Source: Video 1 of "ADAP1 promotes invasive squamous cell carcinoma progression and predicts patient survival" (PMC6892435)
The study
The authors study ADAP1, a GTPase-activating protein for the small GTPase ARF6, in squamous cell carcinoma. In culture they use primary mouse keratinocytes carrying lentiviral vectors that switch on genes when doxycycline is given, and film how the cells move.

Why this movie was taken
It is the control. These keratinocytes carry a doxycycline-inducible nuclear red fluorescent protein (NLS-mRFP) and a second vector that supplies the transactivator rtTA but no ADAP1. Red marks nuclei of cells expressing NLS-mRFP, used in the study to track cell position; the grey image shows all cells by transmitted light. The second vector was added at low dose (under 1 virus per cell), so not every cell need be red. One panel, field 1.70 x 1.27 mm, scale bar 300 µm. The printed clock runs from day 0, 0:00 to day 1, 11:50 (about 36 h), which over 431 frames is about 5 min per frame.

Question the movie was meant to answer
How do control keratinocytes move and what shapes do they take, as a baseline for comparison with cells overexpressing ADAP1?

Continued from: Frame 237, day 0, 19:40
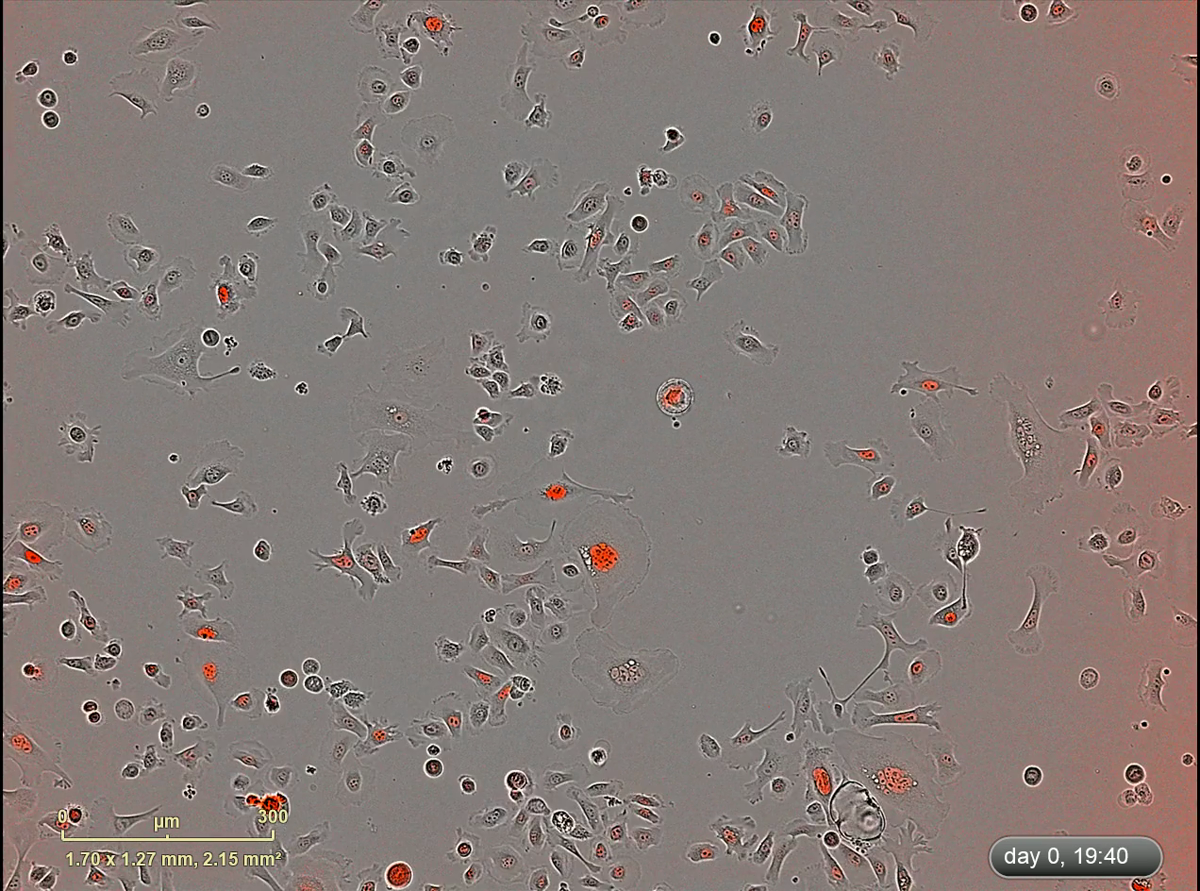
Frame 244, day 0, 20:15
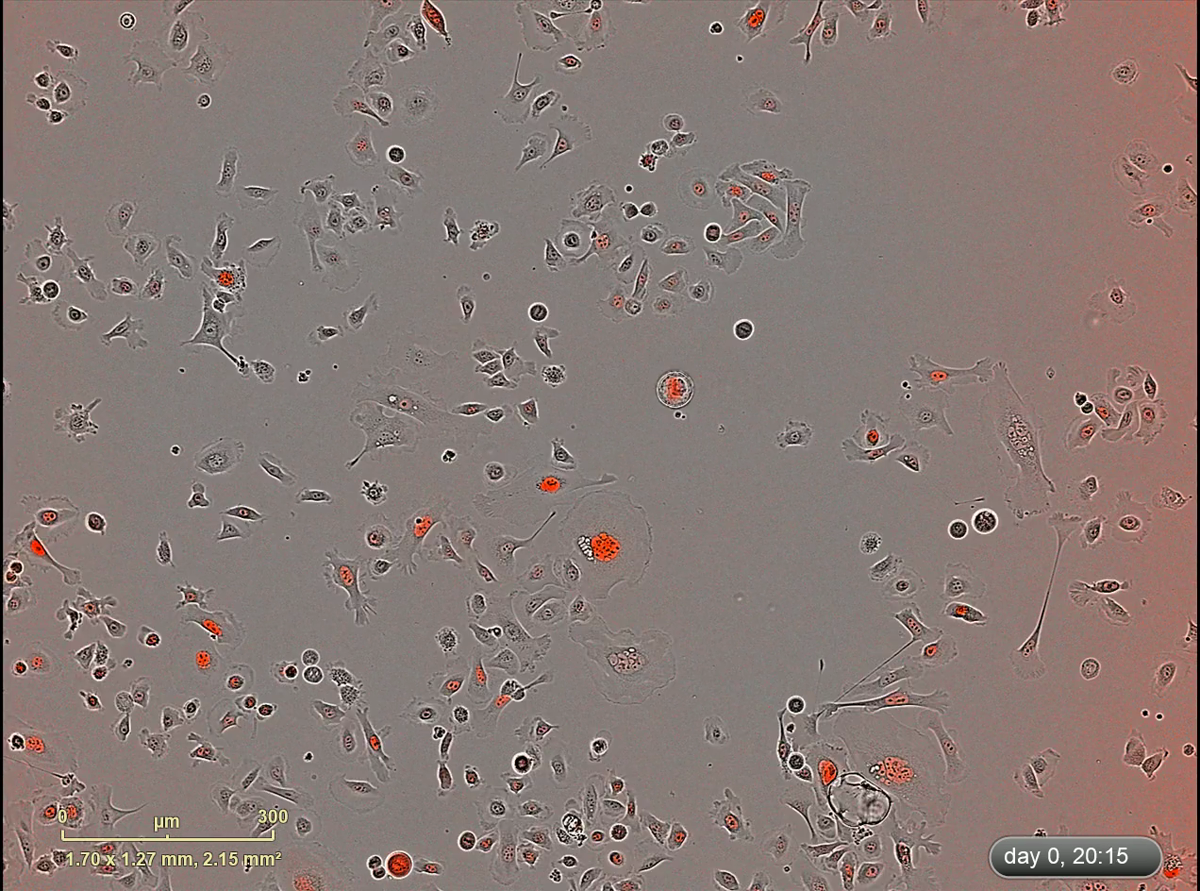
The keratinocytes keep alternating between stretching and letting go. The vacuolated cell on the right that had collapsed onto thin tethers is a complete ball by 19:45, so its remaining adhesions probably failed under contraction. The second round cell beside it from 20:00 is not its daughter: it was already there as a small spread neighbour at 19:45, and has itself rounded up, perhaps for mitosis. Just below, a bar-shaped unlabelled cell lengthens from about 125 to 210 µm, its two spread ends joined by a thin bridge, as if both ends pull apart. The lower of the lower-left daughters loses its new tail, so its polarity was short-lived.

A spread cell right of the upper-central clusters is round by 20:00 and still single at 20:15, probably entering mitosis. The large positive cell at the lower edge has been filled with dispersed NLS-mRFP for about 40 min and is still single, already longer than the half hour a smaller positive cell needed, while a small round cell touching it has split by 20:15. The fragmented positive cell above the scale bar is gone by 20:05, consistent with dead remains detaching.

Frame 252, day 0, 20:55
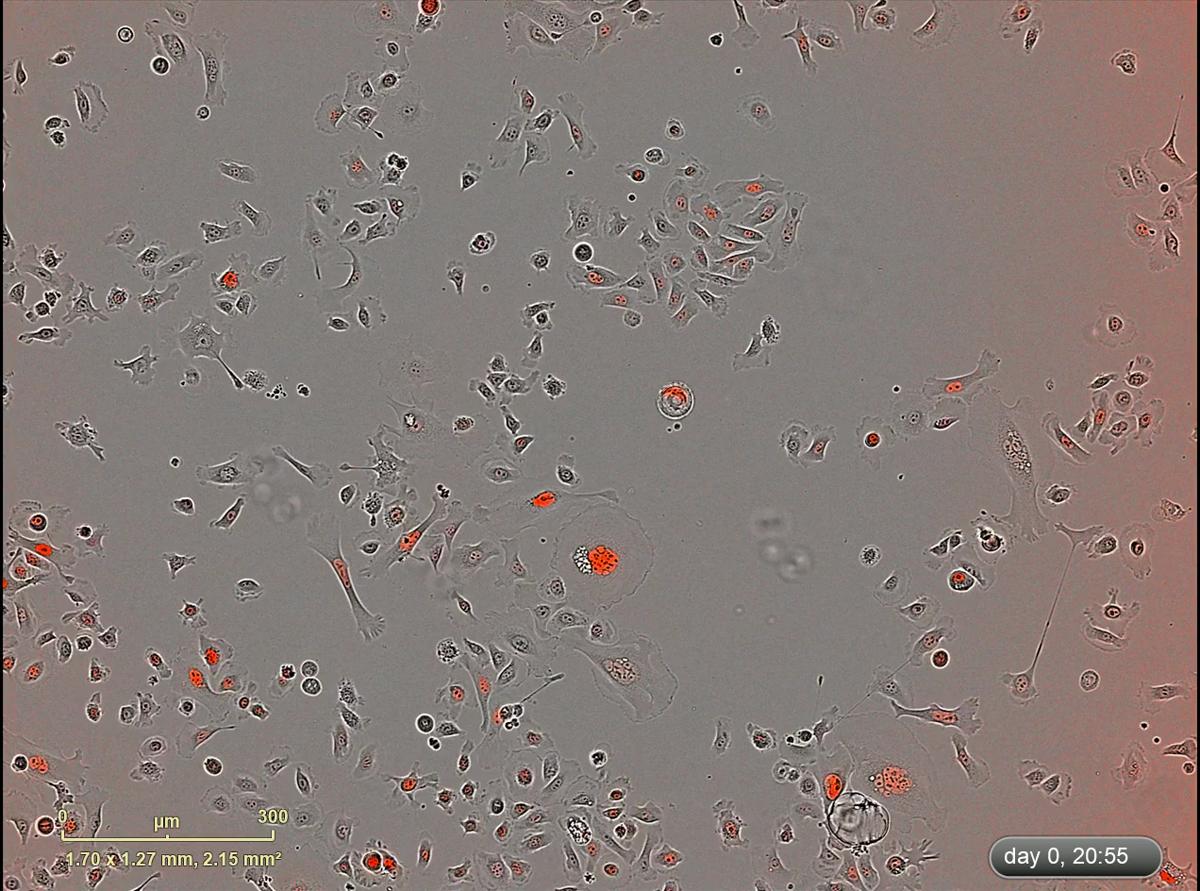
Rounded keratinocytes now complete cytokinesis. The large NLS-mRFP-positive cell at the lower edge is single at 20:25, cleaving at 20:30, and two touching positive cells by 20:35 that have begun to respread by 20:55. It spent about 55 min between envelope breakdown and cleavage, nearly twice the half hour seen in a smaller positive cell, perhaps because its large, probably double chromosome load slowed spindle assembly. Its two reporter lobes beforehand suggest that a binucleate cell can still divide. The unlabelled round cell right of the upper-central cluster splits by about 20:25, and its products are already changing shape at 20:55. The small round cell beside the vacuolated ball on the right also splits, by 20:35, while the ball itself starts to respread undivided. The giant central cell remains single.

Migrating cells again load slowly and release fast. The left-centre positive cell stretches from about 110 to 185 µm, with fan-like lamellae at both ends and its nucleus drawn out along the axis, suggesting opposing protrusions put it under tension. Beside the giant cell, an unlabelled cell bows into an arc, then loses its long tail between 20:40 and 20:50, probably as rear adhesions fail. The bar-shaped cell on the right still holds its thin bridge.

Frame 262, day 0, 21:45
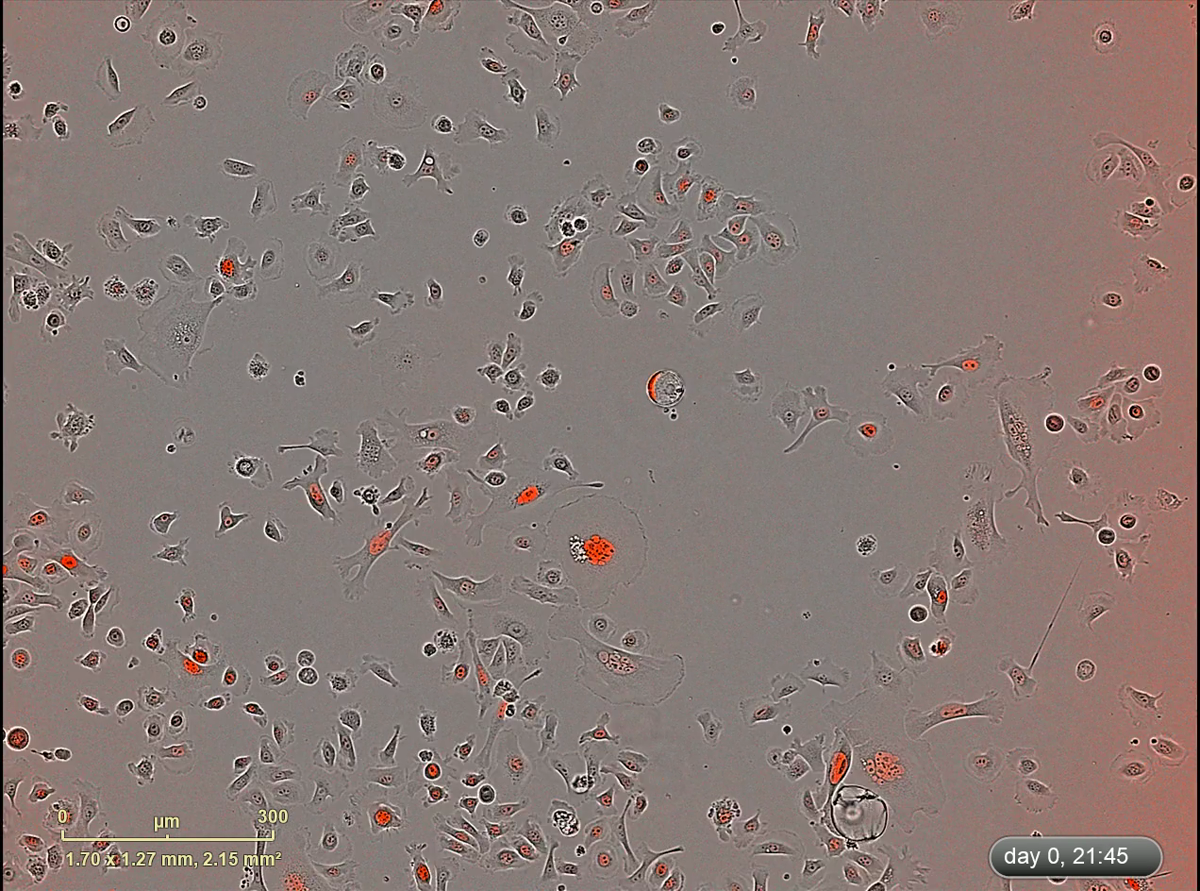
The tug-of-war within the left-centre NLS-mRFP-positive keratinocyte is settled: its upper front wins. The nucleus moves toward that end while the opposite process thins to a stalk, still holding at 21:35. By 21:45 the stalk is gone and the cell has shortened from about 200 to under 100 µm, probably because contractile tension broke the remaining adhesions. Its positive neighbour does the reverse, spreading a broad lamella away from its narrow tail and reaching about 190 µm.

On the right, the bar-shaped cell's bridge no longer joins its two spread ends. The lower body keeps a thin tail, so either the upper adhesion failed or the bridge broke.

The lower-edge daughters respread, one elongating by 21:20, and lie roughly 90 µm apart at 21:45, so motility returns within an hour of cytokinesis. Beside the upper-central cluster, a round unlabelled cell gives way to a refractile pair around 21:20, probably another division. The giant central cell stays single with its patchy nucleus, and barely moves.

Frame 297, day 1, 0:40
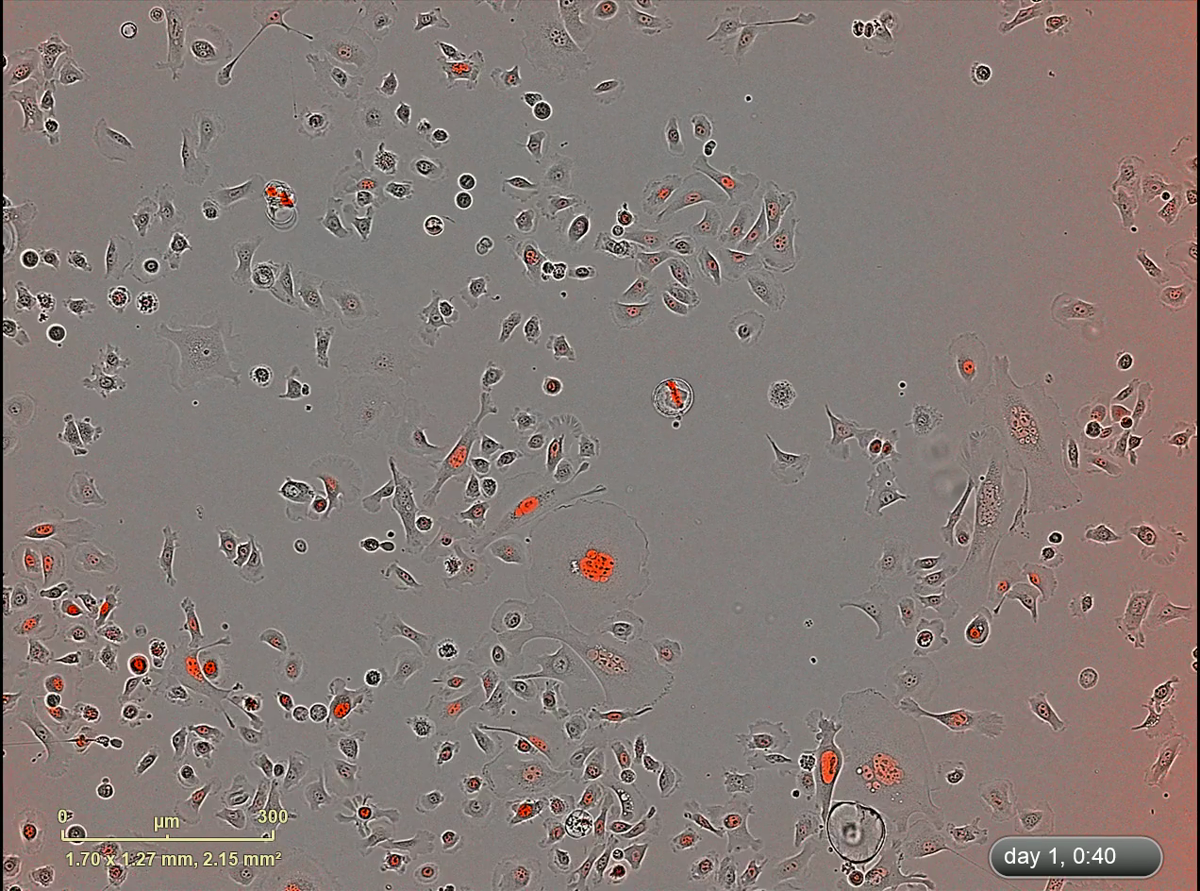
The keratinocytes keep alternating crawling with division, and the daughters quickly become motile. One large unlabelled cell left of centre is round by 23:05 and a pair by 23:40. At 0:10 the two flatten as mirror-image crescents with fronts facing apart, suggesting that the division axis helps set the first migration direction. The NLS-mRFP-positive cell right of the field centre is still flat at 23:55, a ball at 0:00-0:05, and two small positive cells by 0:40.

Of the two left-centre positive cells, one turns into a thin-tailed spindle, rounds by 23:25, fills with reporter and splits at 0:15. The other crawls about 170 µm toward the upper right, stretching to roughly 180 µm at 23:40, shortening by 0:10, then re-extending. They passed close together, so their identities could be swapped.

The giant central cell stays single, but its patchy nucleus keeps enlarging, with reporter area rising from about 1,300 to 1,750 µm² since 21:00. Growth without division suggests continued DNA replication, though DNA is not measured. The isolated round body never spreads and keeps swelling, to about 50 µm; its compact reporter shifts from a rim crescent to a central band as it turns, as if a nucleus were squeezed around a large inclusion.

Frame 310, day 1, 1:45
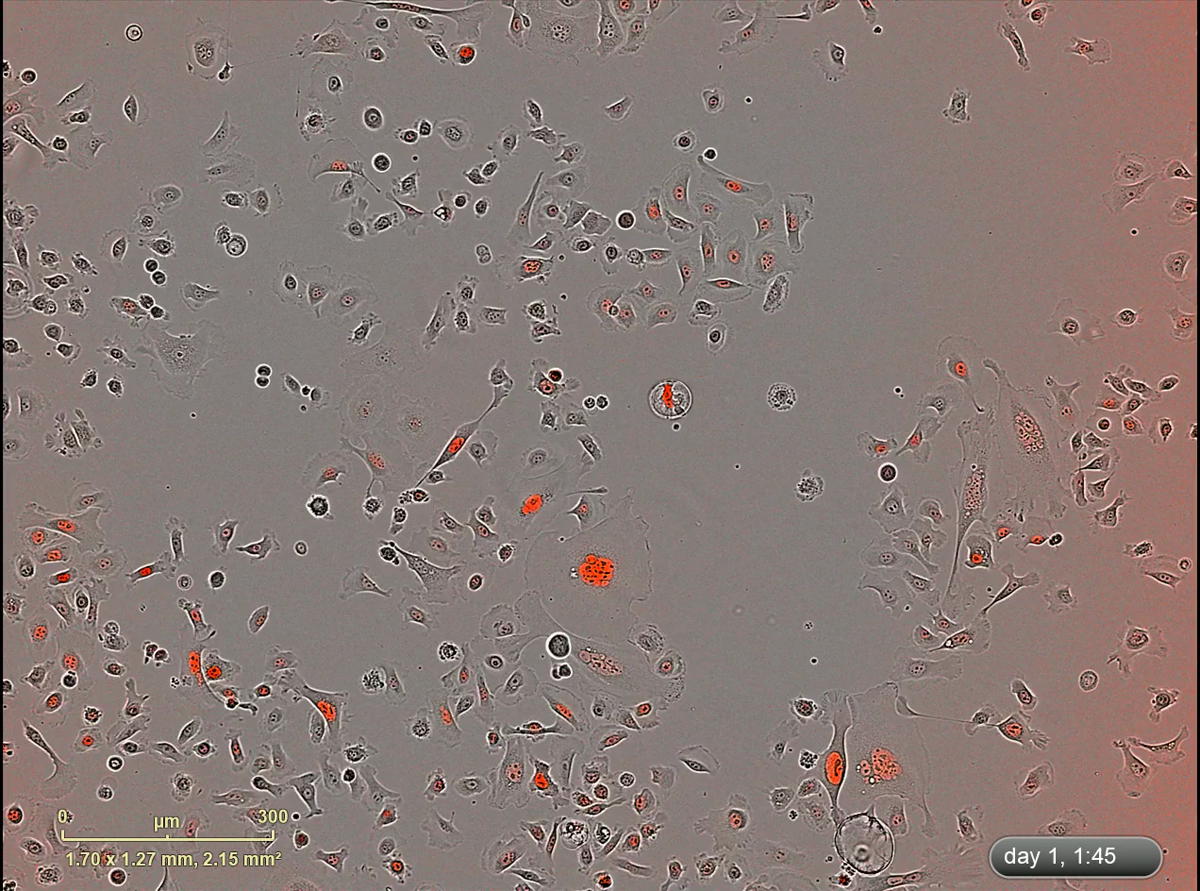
The two daughters of the reporter-positive cell left of centre, still close at 0:40, now respread and move to roughly 70 µm apart, strengthening the mitosis reading. Just below the giant central cell, a broad unlabelled keratinocyte draws into a dense spindle by 1:10 and is round by 1:20. It is still single at 1:45, so mitotic entry is likely but unproven. It is larger than most rounded neighbours, perhaps reflecting higher ploidy; a small round cell beside it is already splitting at 1:45. A bright cell to the lower left only compacts around 1:10, then re-extends a lamella by 1:35, so this looks like a contraction cycle rather than division.

Crawling stays individual. The positive cell beside the giant loses its long process between 1:25 and 1:35, probably by adhesion release, while its positive neighbour thins into a spindle of about 200 µm. An unlabelled spindle nearby advances roughly 90 µm, then shortens and broadens. The giant cell remains single and nearly stationary.

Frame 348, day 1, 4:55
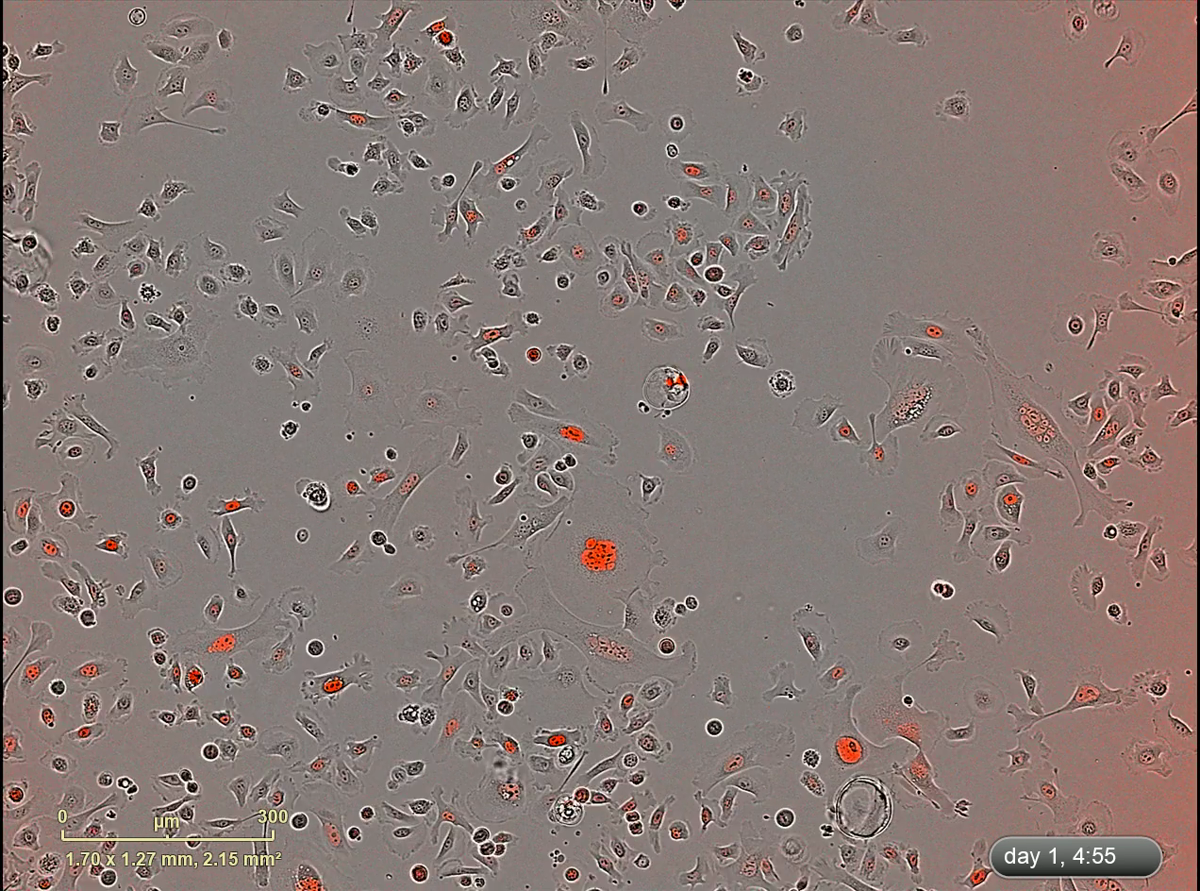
The giant NLS-mRFP-positive keratinocyte above the refractile ring, which failed to divide once before, enters mitosis again, and this time it cleaves abnormally. Its clustered nuclear reporter disperses at 3:20 while the cell is still flat, fitting envelope breakdown. It shrinks onto thin retraction fibres by 3:30 and is a ball at 3:45-3:55. At 4:00 it pinches into one large and two small lobes, as expected of a multipolar spindle in a cell with extra centrosomes. The small lobes then rejoin, and from 4:15 to 4:55 two flat, reporter-containing bodies lie end to end, joined by a narrow bridge, so cytokinesis is far advanced but incomplete. Reporter gathers in each body as nuclear import recovers.

The large unlabelled round cell below the central giant is a pair by about 2:00 and respreading by 2:50, confirming mitosis.

Stretched cells also release. The vacuolated giant on the right pulls in its roughly 300 µm length and by 4:55 is a compact, fan-shaped crawler. The positive spindle beside the ring shortens and broadens, and its elongated nucleus rounds up as the neighbouring giant lets go, suggesting relaxed tension. The central giant stays single and nearly stationary.

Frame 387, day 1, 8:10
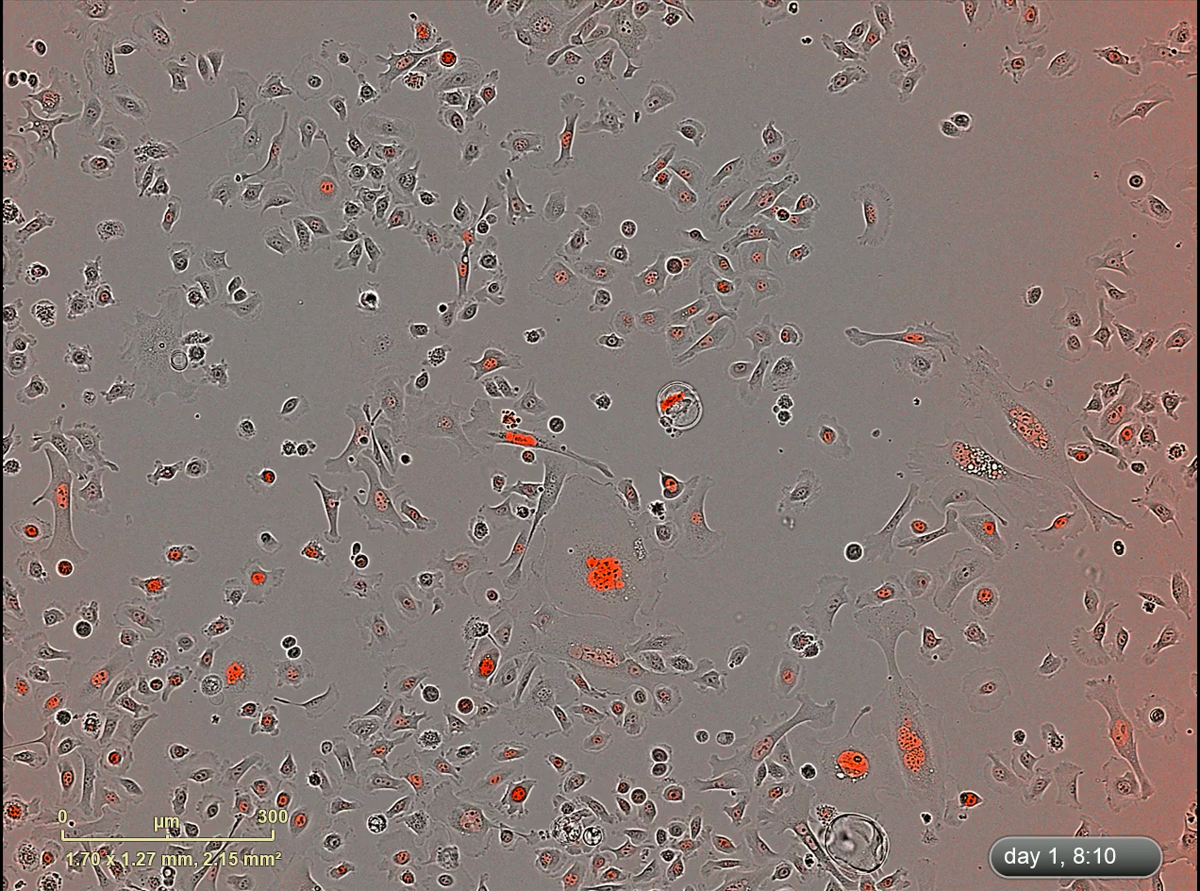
The giant NLS-mRFP-positive keratinocyte above the refractile ring now loses the division it had nearly completed. Until about 6:00 two reporter-containing bodies remain joined by a narrow bridge, each gathering its own compact nucleus. Between 6:00 and 6:45 the bridge widens and the bodies merge, so from 6:45 to 8:10 one flat cell carries two abutting reporter areas. That is regressed cytokinesis: chromosomes were separated and nuclear import restored, but abscission failed, leaving a probably binucleate cell. The central giant, with its single patchy nucleus, fits slippage or an earlier furrow failure better. A stalk ending in an unlabelled fan now adjoins this giant, probably its protrusion, though a separate cell is possible.

Crawling remains individual. A positive cell at lower left stretches to about 170 µm by 5:30, shortens, and then travels toward the central giant, covering roughly 210 µm before compacting. The vacuolated giant on the right stretches until about 6:20, recoils by 7:05 and respreads, displaced about 130 µm. The positive cell above the central giant moves away while trailing a long tail, and an unlabelled neighbour bends along the giant's edge, perhaps guided by contact. Beaded reporter fragments nearby suggest a cell dying by apoptosis. The central giant barely moves.

